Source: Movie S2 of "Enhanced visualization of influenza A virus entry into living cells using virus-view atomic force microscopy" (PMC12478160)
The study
The authors combine a low-force atomic force microscope (AFM), fitted with a soft, ultra-narrow cantilever, with a confocal microscope, and use it to study how influenza A virus behaves on and enters living MDCK (canine kidney) cells.

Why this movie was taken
It is part of establishing the method on live cells. Untreated MDCK cells were given influenza A/WSN (H1N1) virus labelled with Alexa Fluor 594 (IAV-AF594), about 200 particles per cell; imaging began 5 min after inoculation, at 27 °C. Left: AFM topography (grey; brighter is higher, 400 nm height range). Middle: virus fluorescence (magenta). Right: the two merged. Yellow arrowheads mark three particles the authors identify as virions; the paper describes membrane protrusions also present on the cell surface. One frame every 10 s, with the clock running from 0 to 250 s. Each field is 6.0 × 4.5 µm; scale bar 1000 nm.

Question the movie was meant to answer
Can single virions be followed on the living cell surface by shape and fluorescence together, and how does the position of each one behave over time?

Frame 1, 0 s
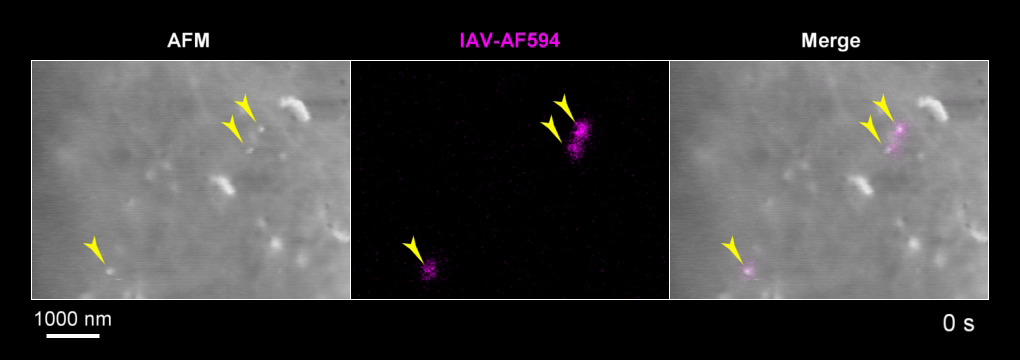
Three influenza virions sit on the upper surface of a living MDCK cell, probably held there by haemagglutinin. From other work, each haemagglutinin binds sialic acid on glycoproteins and glycolipids only weakly, so a virion adheres through many bonds at once. Neuraminidase cuts those sialic acids, and this turnover of contacts can let a particle creep or glide (PMC5366856) until it is held firmly, meets a receptor that triggers uptake, or is taken in by clathrin-mediated endocytosis or macropinocytosis. The membrane and its actin cortex also move, so a virion can be carried passively. At 27 °C all of this should run slower than at 37 °C.

At the start, two virions lie about 0.4 µm apart and the third sits alone nearly 4 µm away. Each is a small bump in the topography that coincides with AF594 signal, so all three still stand exposed on the membrane. Diffraction nearly merges the neighbouring pair's fluorescence, while the AFM separates them. The cell's larger, taller projections carry no AF594, so they are probably microvilli or small ruffles; some small bumps are also unlabelled, so shape alone would not identify a virion. One frame cannot show whether any virion is mobile; the following frames test that.

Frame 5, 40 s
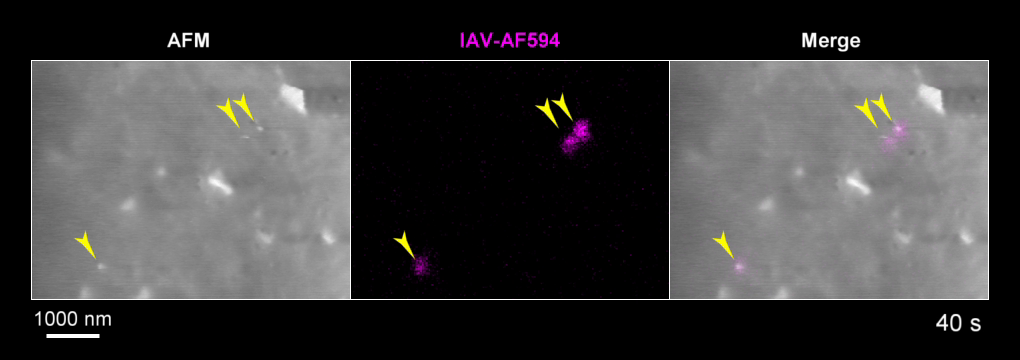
The three virions are behaving differently on the same membrane. One of the neighbours has hardly moved in 40 s, so it is probably held by many haemagglutinin contacts or on a receptor tied to the cortex. Its fixed position also makes whole-field drift an unlikely cause of the others' movement. Its partner shifts back and forth, with the largest step, about 0.3 µm by its bump, between 30 and 40 s, leaving the pair about 0.3 µm apart. This looks like a loosely tethered particle breaking and remaking bonds. Its bump is smeared into a short dash and sits off its AF594 signal, as expected if it moved during or between the two scans. The lone virion creeps about 0.2 µm, mostly in one direction, which could be neuraminidase-assisted rolling or local transport by the membrane.

At 10 s, thin AF594 streaks along the scan lines cross the centre of the cell and are gone by 20 s, probably unbound virus drifting past without attaching. The unlabelled protrusions broaden, shrink or appear meanwhile, so the cortex is active. All three virions remain raised and fluorescent, with no sign of entry.

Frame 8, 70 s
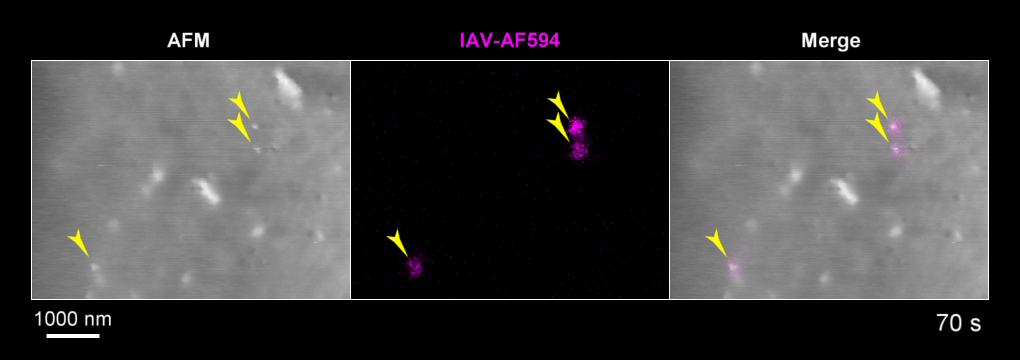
The partner virion is still changing its grip on the membrane. It shifts by only 0.1 to 0.2 µm per frame until 60 s, then jumps about 0.35 µm by 70 s, ending on another side of its steady neighbour. Its bump and AF594 signal move together across this jump, so the whole virion relocated. The steady virion is about 1.5 times brighter than its partner both before and after, so the two have not simply been confused. Pauses broken by a long step suggest that enough haemagglutinin bonds let go at once, perhaps helped by neuraminidase, for it to slide and rebind; a nudge from the AFM tip is also possible. The pair stays 0.3 to 0.4 µm apart, too little evidence for a physical link.

The steady and lone virions now shift about 0.1 µm in the same direction as the surrounding unlabelled surface, so in this interval they may simply be carried by surface or stage movement. The lone virion's creep before 40 s, while the steady one stayed put, was not shared in this way. The partner's jump runs against the common movement. All three remain exposed, so none has entered.

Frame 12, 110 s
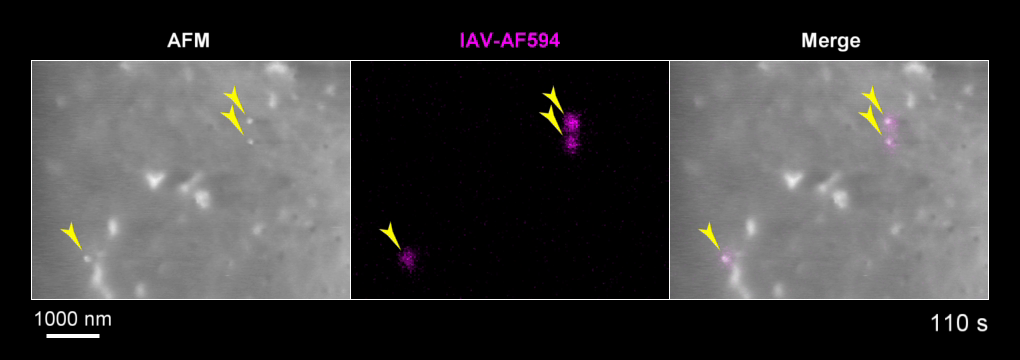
The cell's cortex is now the most active player. The central unlabelled ridge sprouts a side branch by 80 s, becomes three-lobed by 90 s and has separated into a round knob and a thin finger by 110 s, as expected if actin-supported folds are being rebuilt. Taller protrusions also rise beside the lone virion, the nearest within a few tenths of a micrometre. They carry no AF594, and similar ones form away from any marked virion, so a virus-triggered ruffle is not shown.

The partner virion slides away from its steady neighbour, to about 0.5 µm by 90 s, then returns to about 0.4 µm. At 90 s its bump is a dash offset from its fluorescence; by 110 s it is compact and round, so its tether has probably tightened, at least briefly. The steady and lone virions creep 0.1 to 0.2 µm the same way, while at least one protrusion barely moves, so uniform stage drift alone does not explain it. All three remain exposed.

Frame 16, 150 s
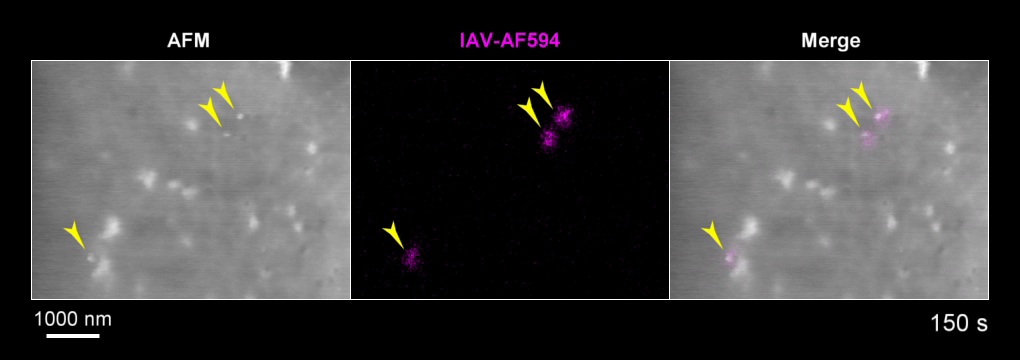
The cell surface now appears to move region by region, carrying virions with it, while the partner virion also slips on its own. The steady virion creeps about 0.2 µm over 40 s, in the same direction as the nearest central protrusion. The lone virion shifts by only about 0.1 µm, roughly the opposite way, as does the tall protrusion beside it. This argues further against uniform stage drift and suggests local membrane or cortical movement, although scan distortion could contribute.

The partner follows its neighbour until 140 s, then steps about 0.25 µm by 150 s. Its AF594 signal moves too, so it remains labelled and bound, probably by exchanging haemagglutinin contacts. Its bump is now faint, which could mean motion during the scan or a lower height; one frame cannot establish uptake.

Cortical remodelling continues: the central knob shrinks within 10 s, and an unlabelled protrusion appears by 150 s about 0.7 µm from the partner, with no demonstrated link to it.

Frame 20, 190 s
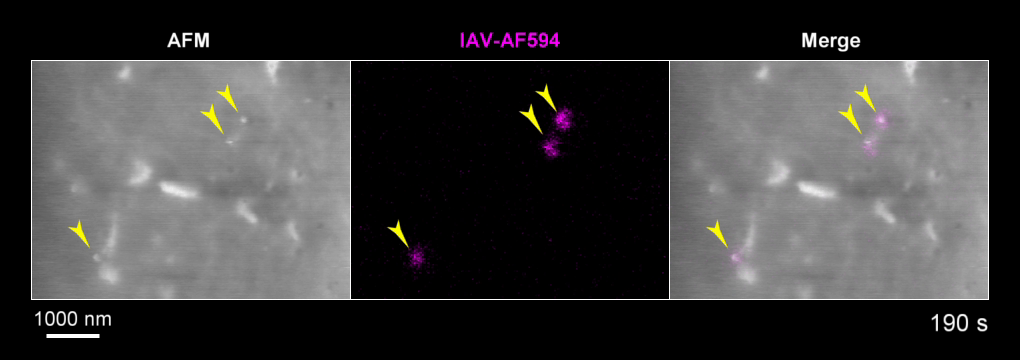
The cell raises a protrusion right against the partner virion, yet the virion stays outside it. By 170 s an unlabelled bump about 0.4 µm across stands beside the virion, its peak 0.15 to 0.2 µm from the AF594 centre. At 180 s it lies between the pair, while the partner's own small bump shows beside it under its AF594; by 190 s it has almost gone. From other work, an actin-driven swelling beside a clathrin-coated pit can cover the pit within about 30 s (PMC5953504). No such closure is seen here, and nothing in this movie reports clathrin. The earlier protrusion near the partner is nearly gone by 170 s, so such folds are short-lived.

Elsewhere the surface is rebuilt from dots into ridges. Two small central protrusions touch by 160 s, part at 170 s and form one tall bar 0.7 to 0.8 µm long by 190 s. Actin polymerising along membrane folds would do this; microvilli tipping over and merging, or bending under the tip, are alternatives. A thin ridge extends almost to the lone virion by 180 s and then shortens; that virion shifts only about 0.1 µm and keeps its bump and AF594 signal.

The partner shuttles by 0.1 to 0.3 µm, remaining 0.4 to 0.6 µm from its neighbour. Its bump remains visible, so the faintness at 150 s was probably motion, not uptake.

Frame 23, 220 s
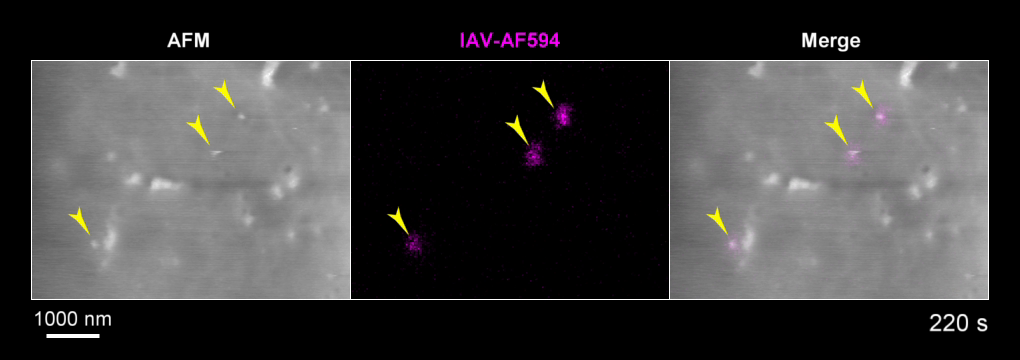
The partner virion has begun to wander away from its steady neighbour. It edges off, then takes its longest step of this interval, 0.25 to 0.35 µm, between 210 and 220 s, widening the gap from 0.5 to 0.6 µm to 0.8 to 0.9 µm. Its bump is compact at 210 s but streaked at 200 and 220 s, while its AF594 signal travels with it. That fits a whole virion exchanging haemagglutinin contacts, perhaps with neuraminidase releasing some. The steady virion shifts under 0.1 µm, and the widening gap argues against a short, fixed link between them.

The lone virion creeps about 0.25 µm, mostly after 200 s, as the blob beside it becomes a crescent and then loses its separate form. The wider surface around it hardly shifts meanwhile, so general drift does not explain this; local membrane remodelling may have carried it, although rolling is possible. Elsewhere the central bar shortens to about 0.6 µm while a pair of unlabelled bumps enlarges, so the folds are transient. All three virions remain raised and labelled, with no sign of uptake.

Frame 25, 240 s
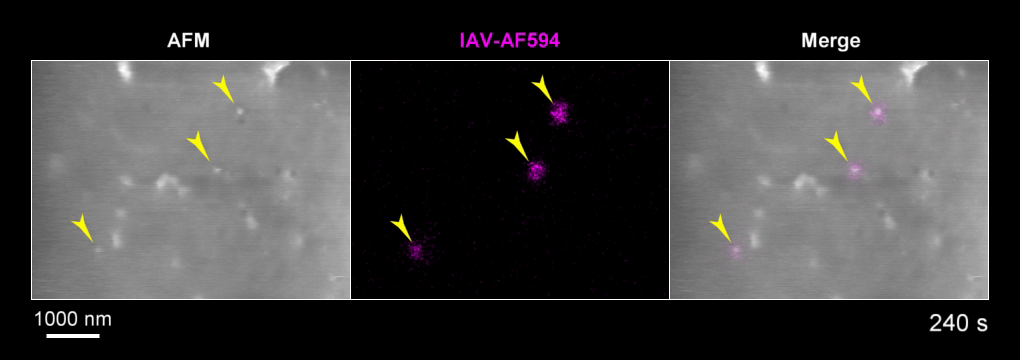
The partner virion now keeps travelling away from its steady neighbour instead of shuttling back. It moves about 0.25 µm by 230 s and another 0.1 µm by 240 s, while the steady virion shifts only about 0.1 µm, so their gap reaches roughly 1.2 µm, the widest so far. The partner's AF594 signal follows it. Neuraminidase clearing receptors behind a rolling particle could favour such a run, but a random walk can also produce a few steps the same way. Its bump is faint or dash-like, again suggesting weak anchoring.

The cortex keeps rearranging its folds: the straight central bar bends into an arch, and the ridge beside the lone virion breaks into two small bumps. The virion creeps about 0.1 µm and is not drawn into them. Its bump looks fainter at 240 s, perhaps lower or less well traced, but it is still there over AF594 signal, so uptake is not shown for any virion.

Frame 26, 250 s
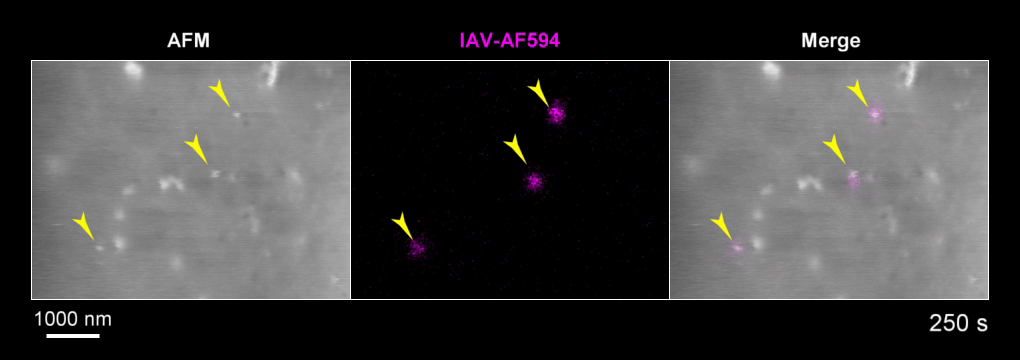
The partner virion keeps slipping across the membrane, and the movie ends without evidence of entry. Its AF594 signal moves about 0.2 µm farther from the steady neighbour, leaving their fluorescence centres about 1.3 µm apart, while its streaked bump has hardly advanced and lies nearly 0.2 µm short of that signal. The likely reason is that the virion moved between the tip's pass and the fluorescence reading, as expected if its haemagglutinin contacts are still breaking and re-forming. A small unlabelled bump nearby is probably a membrane protrusion. The steady and lone virions shift by less than 0.1 µm, and their bumps match their signals closely. The lone one's bump is clearer again, so its faintness at 240 s was probably poor tracing rather than sinking.

The cortex still reshapes its folds: the central arch shrinks from about 0.7 to 0.5 µm long, and the branched protrusion near the steady virion narrows.

Over 250 s, combined shape and label kept three virions distinct from similar protrusions and showed different mobility on one membrane. What sets that difference, whether receptor contacts, neuraminidase or cortical anchoring, is not resolved here.

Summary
Influenza virions hold on to a cell through many weak haemagglutinin-sialic acid bonds. Neuraminidase cuts those sialic acids, and the membrane and actin cortex move beneath, so a bound particle can roll, slip or be carried. Here three labelled virions stay exposed on one MDCK cell for 250 s. The steady virion creeps 0.5 to 0.6 µm overall, mostly by 150 s. Until then the surface around it moves by a similar amount the same way, so it shifts little relative to its patch of membrane. The lone virion has a net displacement of nearly 0.5 µm in broadly the same direction, but not in step with the steady one, so common stage drift does not explain all of it.

The partner virion behaves differently. It jumps around its neighbour by 70 s, shuttles within roughly 0.6 µm until about 190 s, then moves away, widening the gap to 0.8 to 0.9 µm at 220 s and 1.3 µm at 250 s by fluorescence. Its average step is about 0.15 µm per 10 s, against 0.05 µm for its neighbour. Meanwhile the cell continually remodels unlabelled protrusions, probably microvilli or small ruffles. One rises against the partner at 170 to 180 s and subsides. No virion visibly enters.

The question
The movie clearly shows that single virions can be followed: every marked particle has a small bump with AF594 signal from 0 to 250 s, although at 170 s a protrusion beside the partner nearly hides its bump. AFM separates the pair at 0 s, when their fluorescence nearly merges, and the label excludes similar protrusions, as at 150 and 170 s. Fast movement limits the match: the partner's bump and signal differ by up to nearly 0.2 µm (30, 50 and 250 s), against about 0.06 µm at most for the others. Through the close approach at 60 to 70 s, the pair's identities are supported by the steady virion staying about 1.5 times brighter, although sampling is only every 10 s.

Position over time is answered partly. The partner's independent movement is clear (70, 150, 220, 250 s), but the other two cannot be separated fully from surface or stage movement. The cause of movement is not shown.

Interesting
1. The partner switches from shuttling to a longer run after about 190 s. Neuraminidase-driven rolling could explain this, but random walks built from its own step lengths give a run this long in about one case in three. I am confident of the separation, not of a motor-like mechanism. The tip is not needed for movement: in the companion Movie S3, two other virions already step about 0.1 µm per 10 s before AFM scanning starts, and much the same during it. Many tracks with and without zanamivir, which stopped influenza virions moving on receptor-coated glass (PMC5366856), would test it.

2. Between 110 and 150 s, most of the surface and the steady virion move one way, while the lone virion and the protrusion beside it move slightly the other way. Regional cortical flow may carry bound virus. I am moderately unsure, because the lone virion's shift is under 0.1 µm and scan distortion is possible. Fixed substrate beads, a membrane label and latrunculin would help.

3. Protrusions fuse into a bar (160 to 190 s), which later bends into an arch, while folds beside the lone virion, and briefly beside the partner, come and go without engulfing either. The reshaping is clear; its actin origin is probable. A response to virus is unsupported: Movie S1, of an MDCK surface with no virus mentioned, shows similar turnover at the same temperature and frame rate. Labelled actin, a clathrin marker and Arp2/3 inhibition would test whether any fold beside a virion is an uptake attempt.

